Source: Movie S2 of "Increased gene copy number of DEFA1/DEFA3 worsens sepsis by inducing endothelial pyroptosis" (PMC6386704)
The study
Mice naturally lack neutrophil defensins. The authors made transgenic mice carrying low (6) or high (48) copy numbers of human DEFA1/DEFA3, which encode human neutrophil peptides 1–3. They compare them with wild-type mice after cecal ligation and puncture (CLP), a sepsis model.

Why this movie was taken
It is one of a set comparing leukocyte behaviour in the three genotypes after CLP or sham operation. This one shows a low-copy-number mouse 72 h after CLP. A mesenteric vessel is imaged in the living, anaesthetised mouse by two-photon microscopy (800 nm, 25× objective). Red is rhodamine 6G, injected intravenously to label leukocytes. The authors count a cell as adherent if it stays still along the inner vessel wall for at least 1 min. One main panel, with a small overview at top right and a time bar at bottom right. 50 frames, about 3.3 s apart by the printed clock (0 to 2 min 40.7 s). Scale bar 100 µm.

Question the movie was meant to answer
How do labelled leukocytes behave in this vessel over time, which move or stay in place, and where?

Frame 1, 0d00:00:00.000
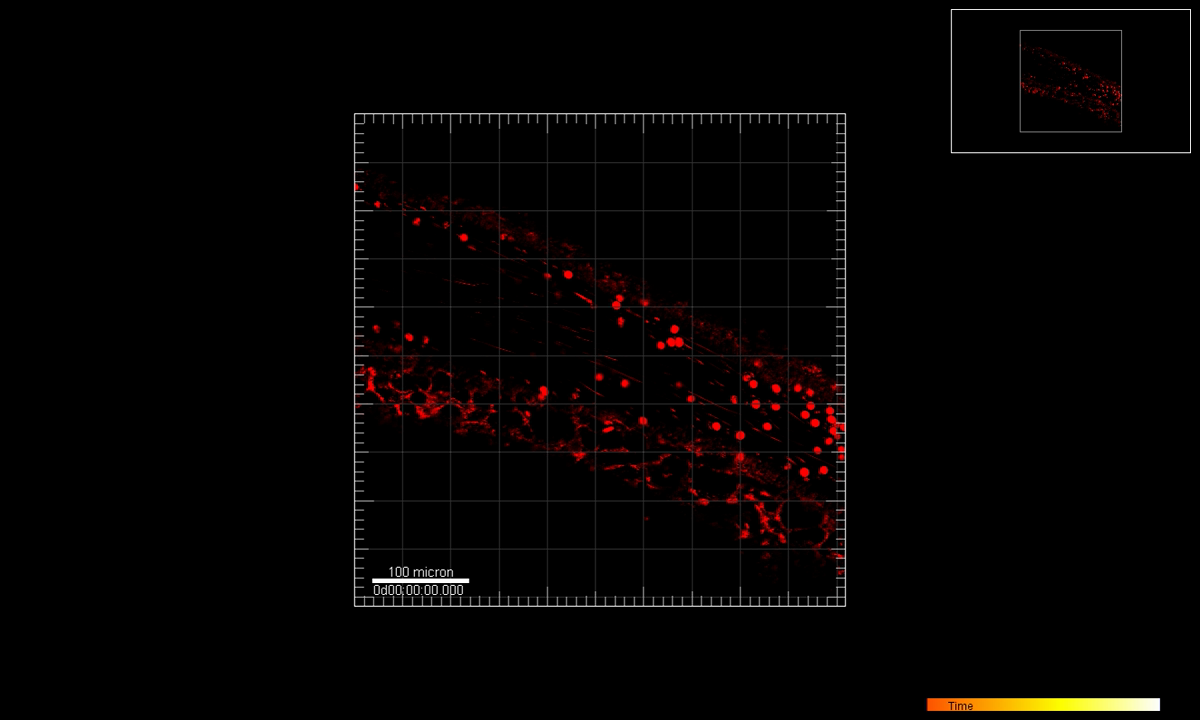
A mesenteric vessel, probably a venule or small vein judging by its width of over 100 µm and the leukocytes along it, carries blood through tissue inflamed by sepsis. Normally most leukocytes travel in the stream. In other inflamed venules, activated endothelium displays selectins that slow leukocytes into rolling, then ligands such as ICAM-1 that let activated integrins hold them still. The experiment asks how strongly this capture operates 72 h after CLP in a mouse with few human DEFA1/DEFA3 copies. One animal cannot by itself reveal the genotype's effect.

Many leukocytes already appear to be slow or captured: rhodamine 6G, a cationic dye that collects in mitochondria, fills dozens of discrete round cells about 7–9 µm across. They are sparse upstream or downstream along one end (flow direction is unknown) and crowd at the other, with small clusters near the upper wall. Thin streaks parallel to the vessel axis are probably cells or platelets carried fast enough to smear during scanning, so blood is likely flowing. The dye also marks the granular wall and a net-like tissue outside it, probably stroma or capillaries around fat cells. Roundness suggests slowness, but only later frames can separate rolling from adhesion lasting a minute.

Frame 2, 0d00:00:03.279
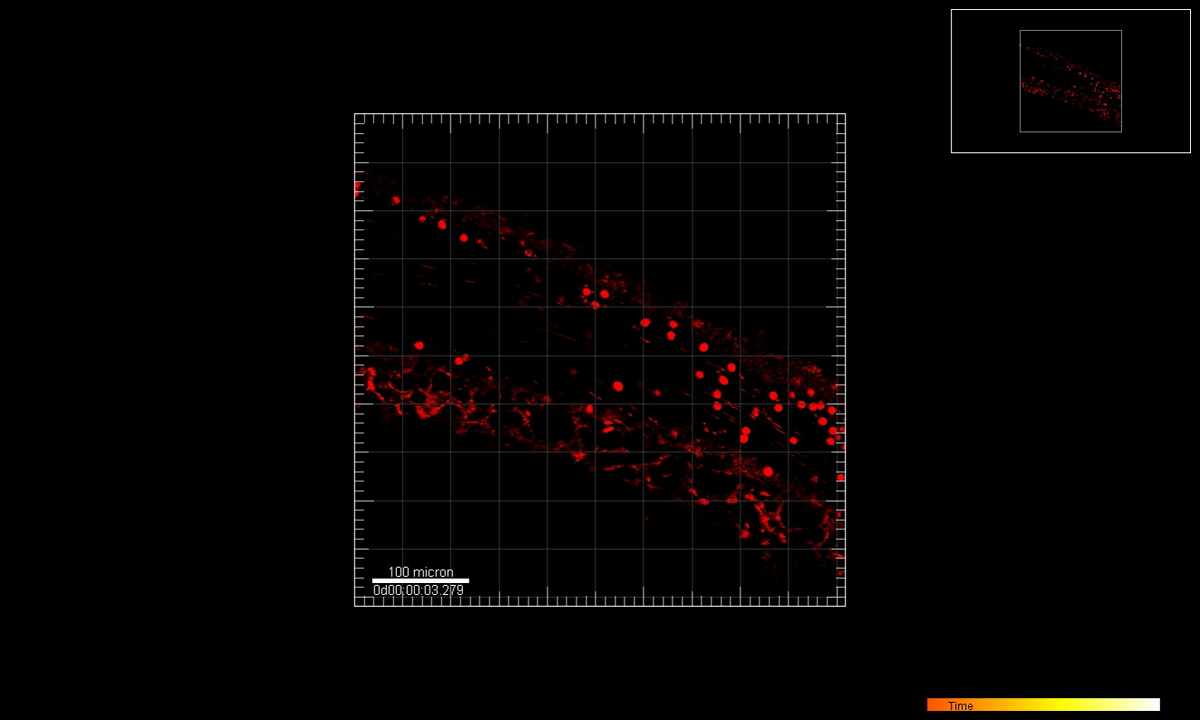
Most of these leukocytes are moving along the vessel rather than firmly held. Within 3.3 s nearly all the round cells near both walls have changed position while the wall and outer net-like tissue stayed put, so the tissue has not simply drifted. Matching small groups by their spacing, such as the trio by the lower wall, suggests steps of about 40–50 µm toward the crowded end, or roughly 12–15 µm/s. That fits rolling, in which selectin bonds probably form and break under flow, though cell identities remain uncertain at this frame rate. Faster streaks between the cells probably mark blood flow.

A few cells may be anchored: one near the upper wall toward the sparse end, and perhaps four in the crowded end, occupy almost the same positions. Integrins could be holding them, but a newcomer could also have replaced a departed cell, and the 1-min criterion is far from met. The earlier impression of many captured cells now looks more like slow transit.

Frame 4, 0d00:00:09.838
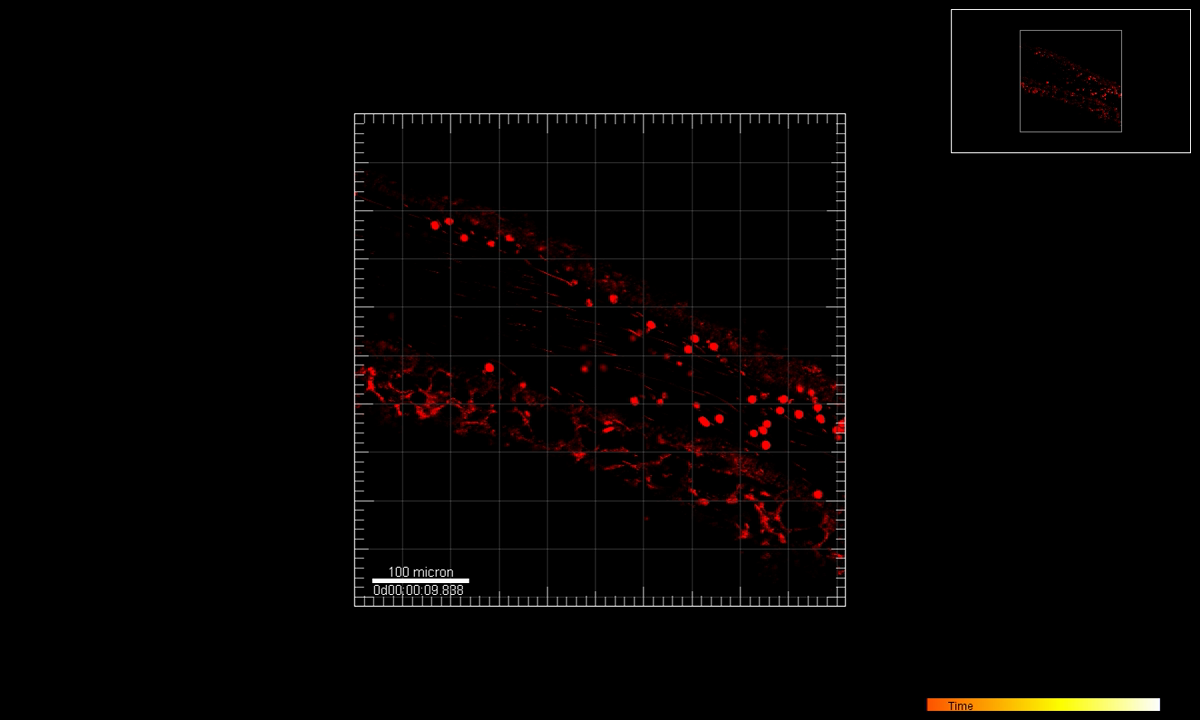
The leukocytes roll at quite different speeds, and one appears to stop as it is watched. The easiest to follow, an isolated cell along the lower wall near the crowded end, advances about 24 µm and then about 34 µm in successive 3.3-s intervals (7–11 µm/s). A close pair farther inside that crowd first creeps only 10–13 µm per interval (3–4 µm/s). One of the two then keeps its place from 6.6 s while its partner probably rolls on another 10 µm or so. Such uneven motion fits selectin bonds breaking and re-forming, and the stop may be integrins starting to hold, though it spans only one interval so far.

The crowding probably owes much to where the optical section lies. Toward the sparse end the cells hug the two walls and leave the lumen between them nearly clear, whereas in the crowd they spread across the whole width, as expected where the section grazes the vessel wall. Slowing, with cells arriving faster than they leave, may add to it.

One cell by the upper wall toward the sparse end holds its position throughout, as does another near the upper wall inside the crowd. Integrin-mediated arrest is possible, but about 10 s remains well short of one minute.

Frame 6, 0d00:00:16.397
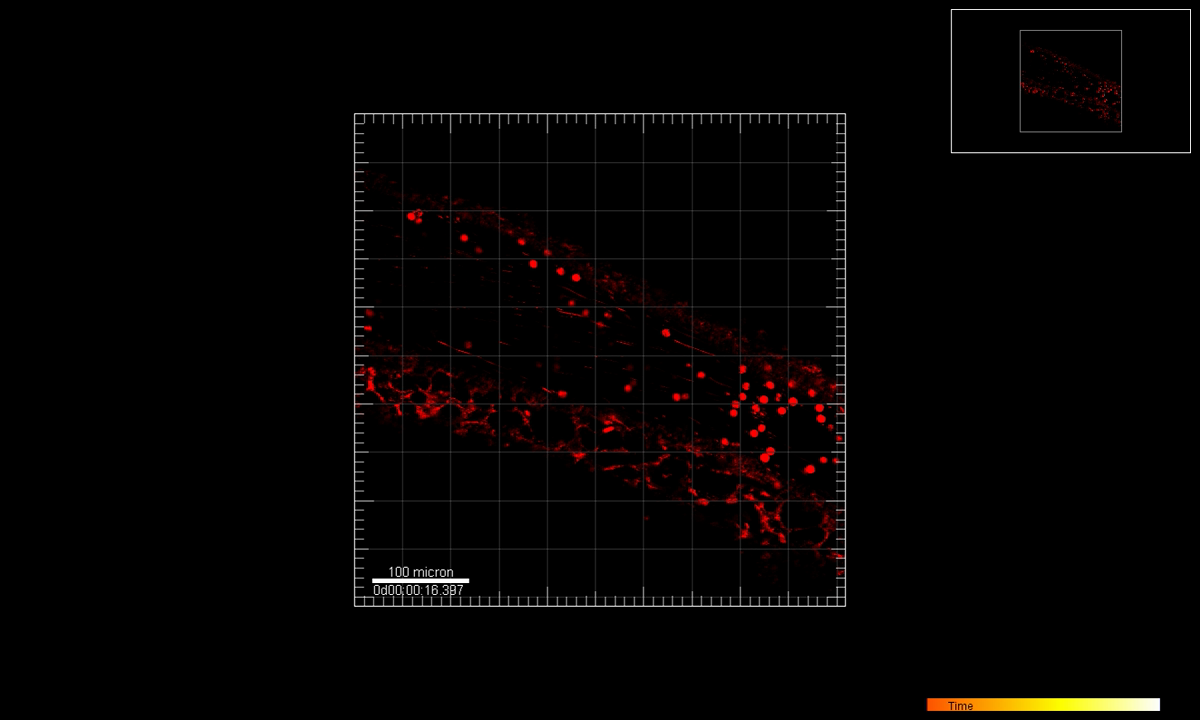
Rolling leukocytes keep streaming into the crowded end, which must be downstream, while very few stay bound. The group by the upper wall at mid-vessel has left, leaving that stretch nearly bare, and the crowd next to it has become denser, so cells seem to arrive in loose batches. One cell on the lower side of the crowd advances about 20 µm, then about 30 µm (roughly 6 and 10 µm/s). The isolated lower-wall cell followed earlier reaches the edge of the view and leaves. The crowd is therefore turning over, not simply accumulating.

The cell by the upper wall toward the sparse end still has not moved after about 16 s, although neighbours have come alongside and gone. They share much the same wall and flow, so its hold is probably cell-specific, perhaps activated integrins, or a local patch of ligand. Two cells in the crowd also seem fixed over this interval, but a nearby position emptied and was refilled, so replacement can mimic adhesion there.

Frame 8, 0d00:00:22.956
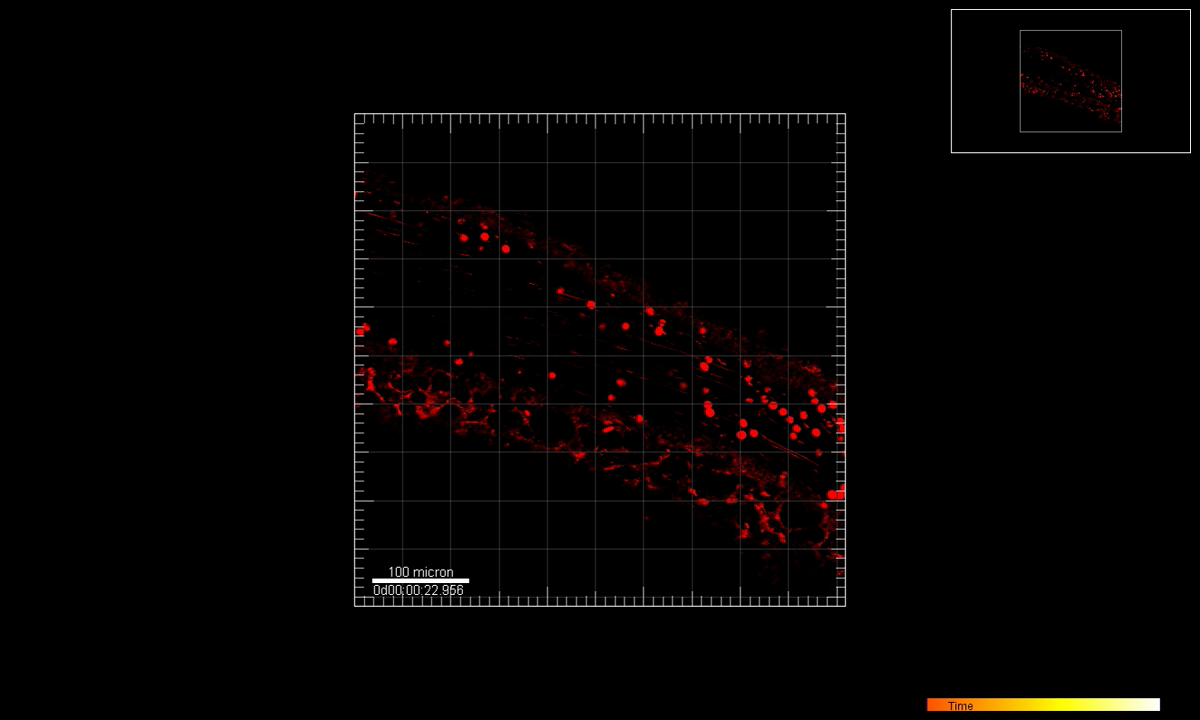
The leukocytes continue rolling downstream in loose groups: cells have refilled the mid-vessel stretch near the upper wall that was almost bare, while the lower side of the crowd has thinned as its cells moved toward the edge of view. A close pair there most likely advanced about 70–75 µm in 6.6 s (11 µm/s), in two similar steps.

Another pair has come up behind the leukocyte that stopped in the crowd at 6.6 s, which has now not moved for about 16 s. At least two other positions within the crowd also stay occupied while neighbours change: one near the upper wall, and one whose cell edges forward only a few micrometres. Rolling and held cells therefore sit side by side, favouring differences in individual bonds, probably integrin engagement, over local flow alone, though replacement is still possible.

The upper-wall cell upstream has now kept its place for about 23 s as others rolled past, still under half the adhesion criterion.

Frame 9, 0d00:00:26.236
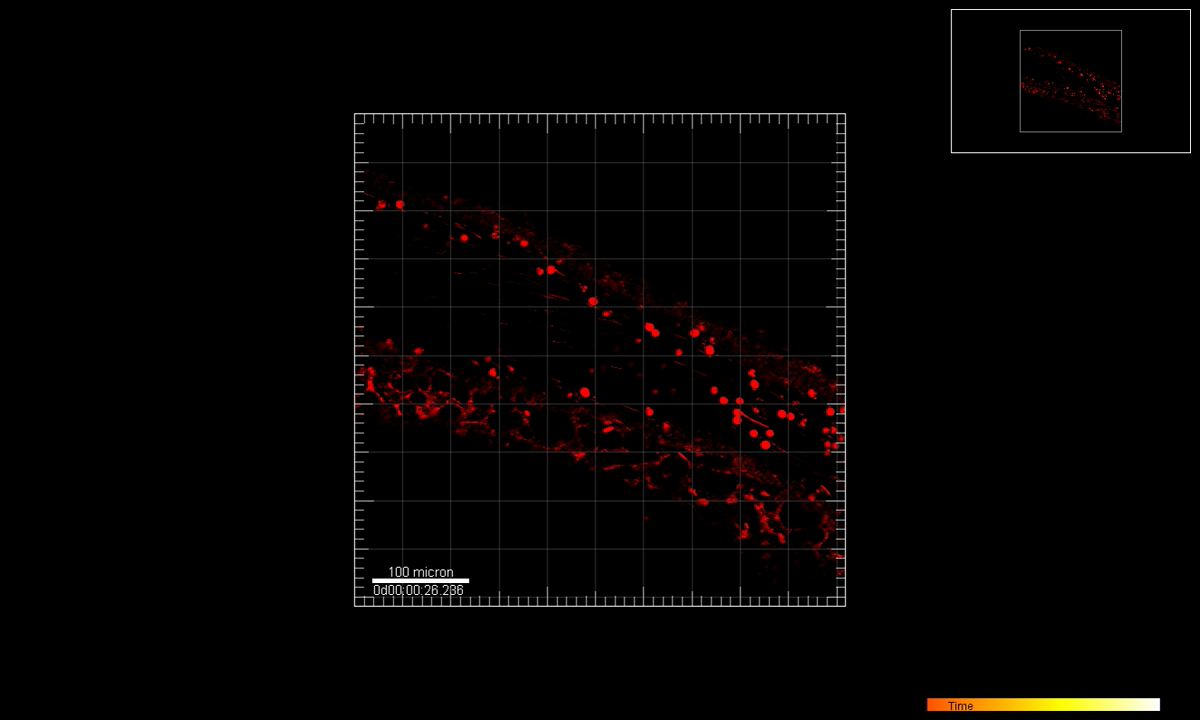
The leukocytes keep rolling past a few held neighbours, and one close pair now shows the contrast well. The pair that had come up behind a stationary leukocyte in the downstream crowd has probably moved past it. It kept its spacing and advanced about 30 µm (roughly 9 µm/s, somewhat slower than before), while the stationary cell stayed put. A second pair just upstream made a similar step. Cells this close should feel similar flow, so the held one probably has stronger bonds, perhaps activated integrins, although a difference in depth could also matter.

The crowd keeps turning over: much of its leading group has moved to or beyond the edge of view, and new leukocytes have appeared along the upper wall upstream. There, the long-held cell has lost its two neighbours yet remains in place at about 26 s. Another cell near the upper wall, within the crowd, also keeps its position. Neither yet meets the 1-min criterion.

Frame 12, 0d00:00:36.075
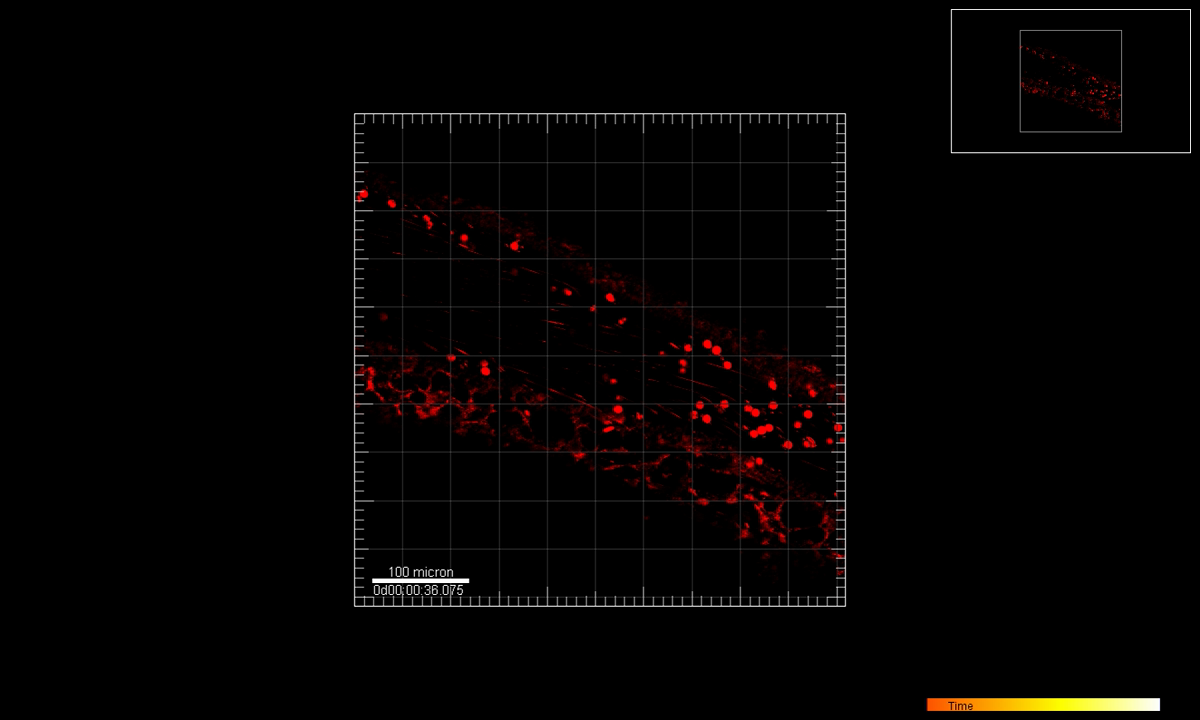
The leukocytes keep rolling past a handful of held cells, and the range of rolling speeds now shows clearly. Two cells probably follow the same lower-wall path one after the other, each covering about 35–55 µm per 3.3-s interval (11–16 µm/s). Within the downstream crowd, a close pair most likely creeps only 7–14 µm per interval (2–4 µm/s) and now sits against the stationary leukocyte. Slow rollers may be forming more selectin bonds or beginning integrin contact, though crowding or depth in the flow could also slow them.

At least three cells have not shifted over the last 10 s: the long-held upper-wall cell, now about 36 s in place, one near the upper wall within the crowd, and the stationary cell beside the creeping pair. Each position stays occupied in successive frames, making replacement less likely, but none has reached 1 min. New leukocytes have entered along the upstream upper wall, so the supply continues. Long streaks in the lumen show fast flow, so arrest is not simply stagnation.

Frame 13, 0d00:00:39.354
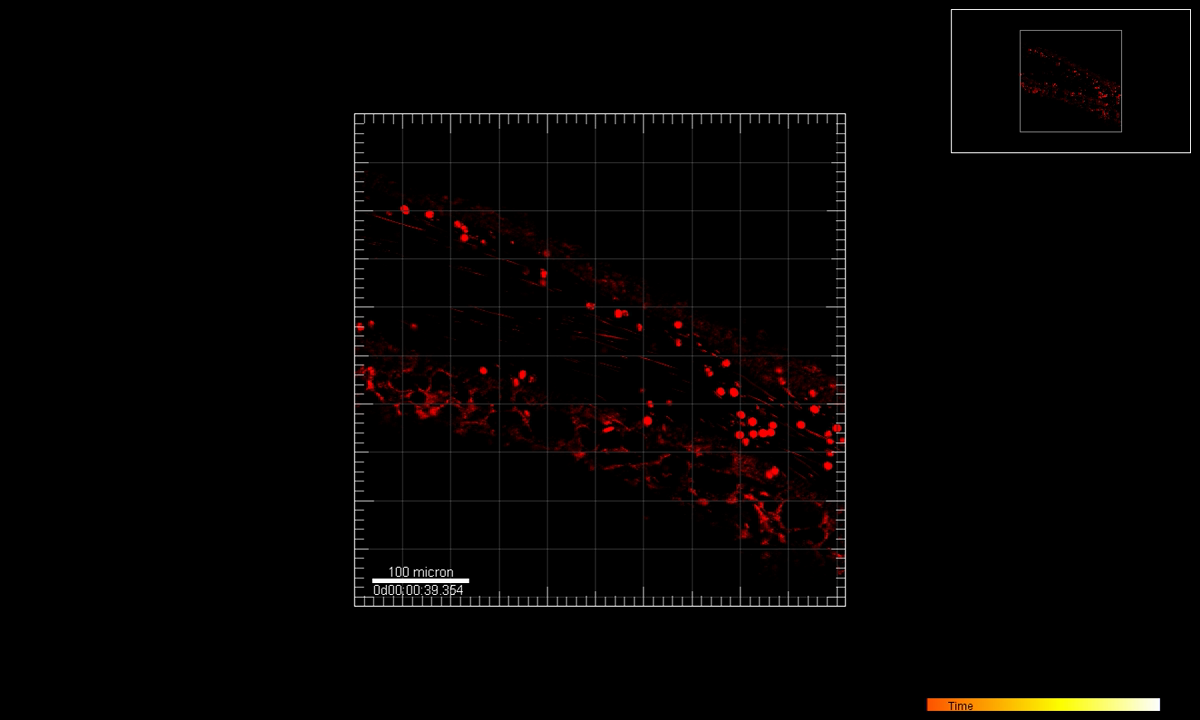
The leukocytes now bunch around a held cell and the slow cells beside it. About eight crowd around the stationary cell and creeping pair in the downstream stretch, where several were more spread out 3.3 s ago, while the stretch just upstream along the upper wall has thinned. Slow cells may be holding up faster ones, or a group may simply be passing. The pair probably creeps another 10 µm or less, while its stationary neighbour has not shifted even though cells press close on several sides, so its hold resists the jostling. Tight packing still makes the identities of the moving cells ambiguous.

Elsewhere rolling continues: the leading lower-wall cell advances about 33 µm (10 µm/s), the small group behind it about 40 µm (12 µm/s), and a pair farther downstream by that wall only about 20 µm (6 µm/s). New arrivals move 40–45 µm along the upstream upper wall, passing close to the long-held cell. That cell stays put at about 39 s, as does the one near the upper wall in the crowd. A smaller, dimmer cell close to the downstream edge of view has also kept its place since about 36 s. All are consistent with arrest but short of 1 min.

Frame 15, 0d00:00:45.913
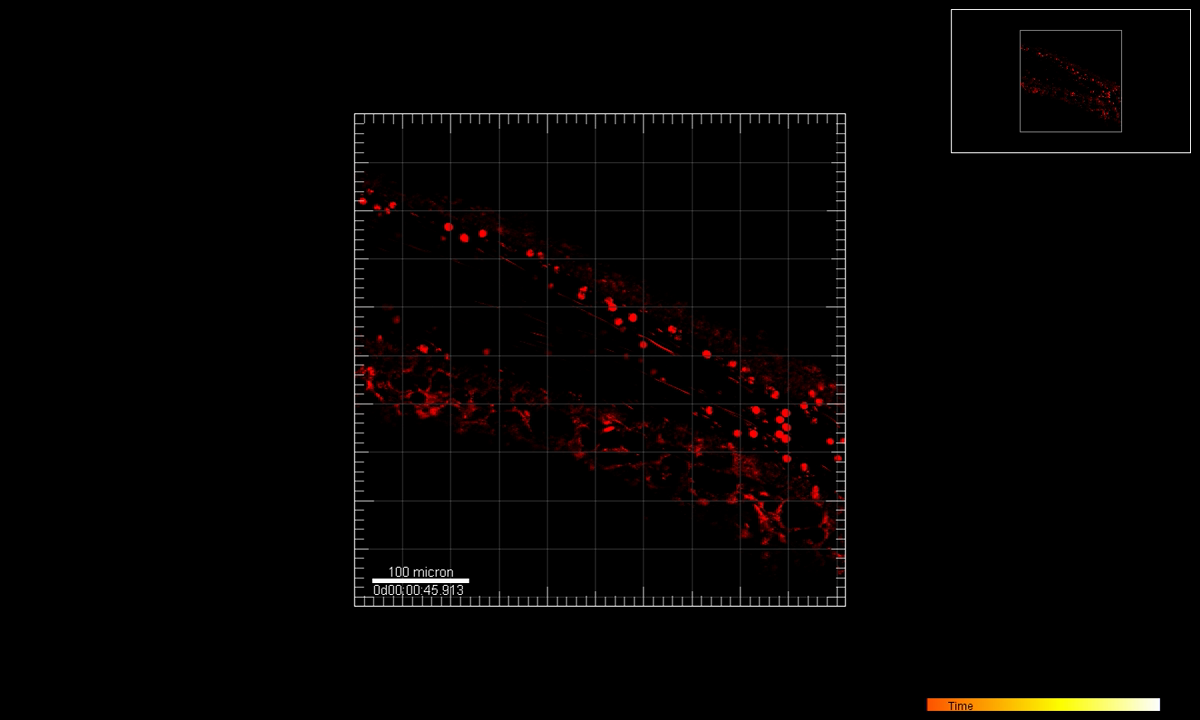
The upper wall now carries most of the arriving rollers, while the lower wall upstream has largely emptied, so leukocytes reach the two walls unevenly. A row of upper-wall cells advances in uneven steps of roughly 20–50 µm per 3.3 s (6–15 µm/s), and another group has entered behind it.

The downstream crowd repacks without being fixed. A few slow cells most likely creep 5–12 µm per interval (2–4 µm/s), and faster leukocytes catch up to form a tight cluster with them. Along its lower side, two others probably pass at 7–12 µm/s. Slow selectin-bonded cells may therefore hold up those behind, although crossing paths blur identities.

Four cells keep their places: the upstream upper-wall cell and the one near the upper wall in the crowd, each at about 46 s, the deeper one that the slow cells have now left behind (about 39 s since it stopped), and the small one near the downstream edge (about 10 s). Integrin arrest fits better than slow rolling, but none has yet been watched for 1 min.

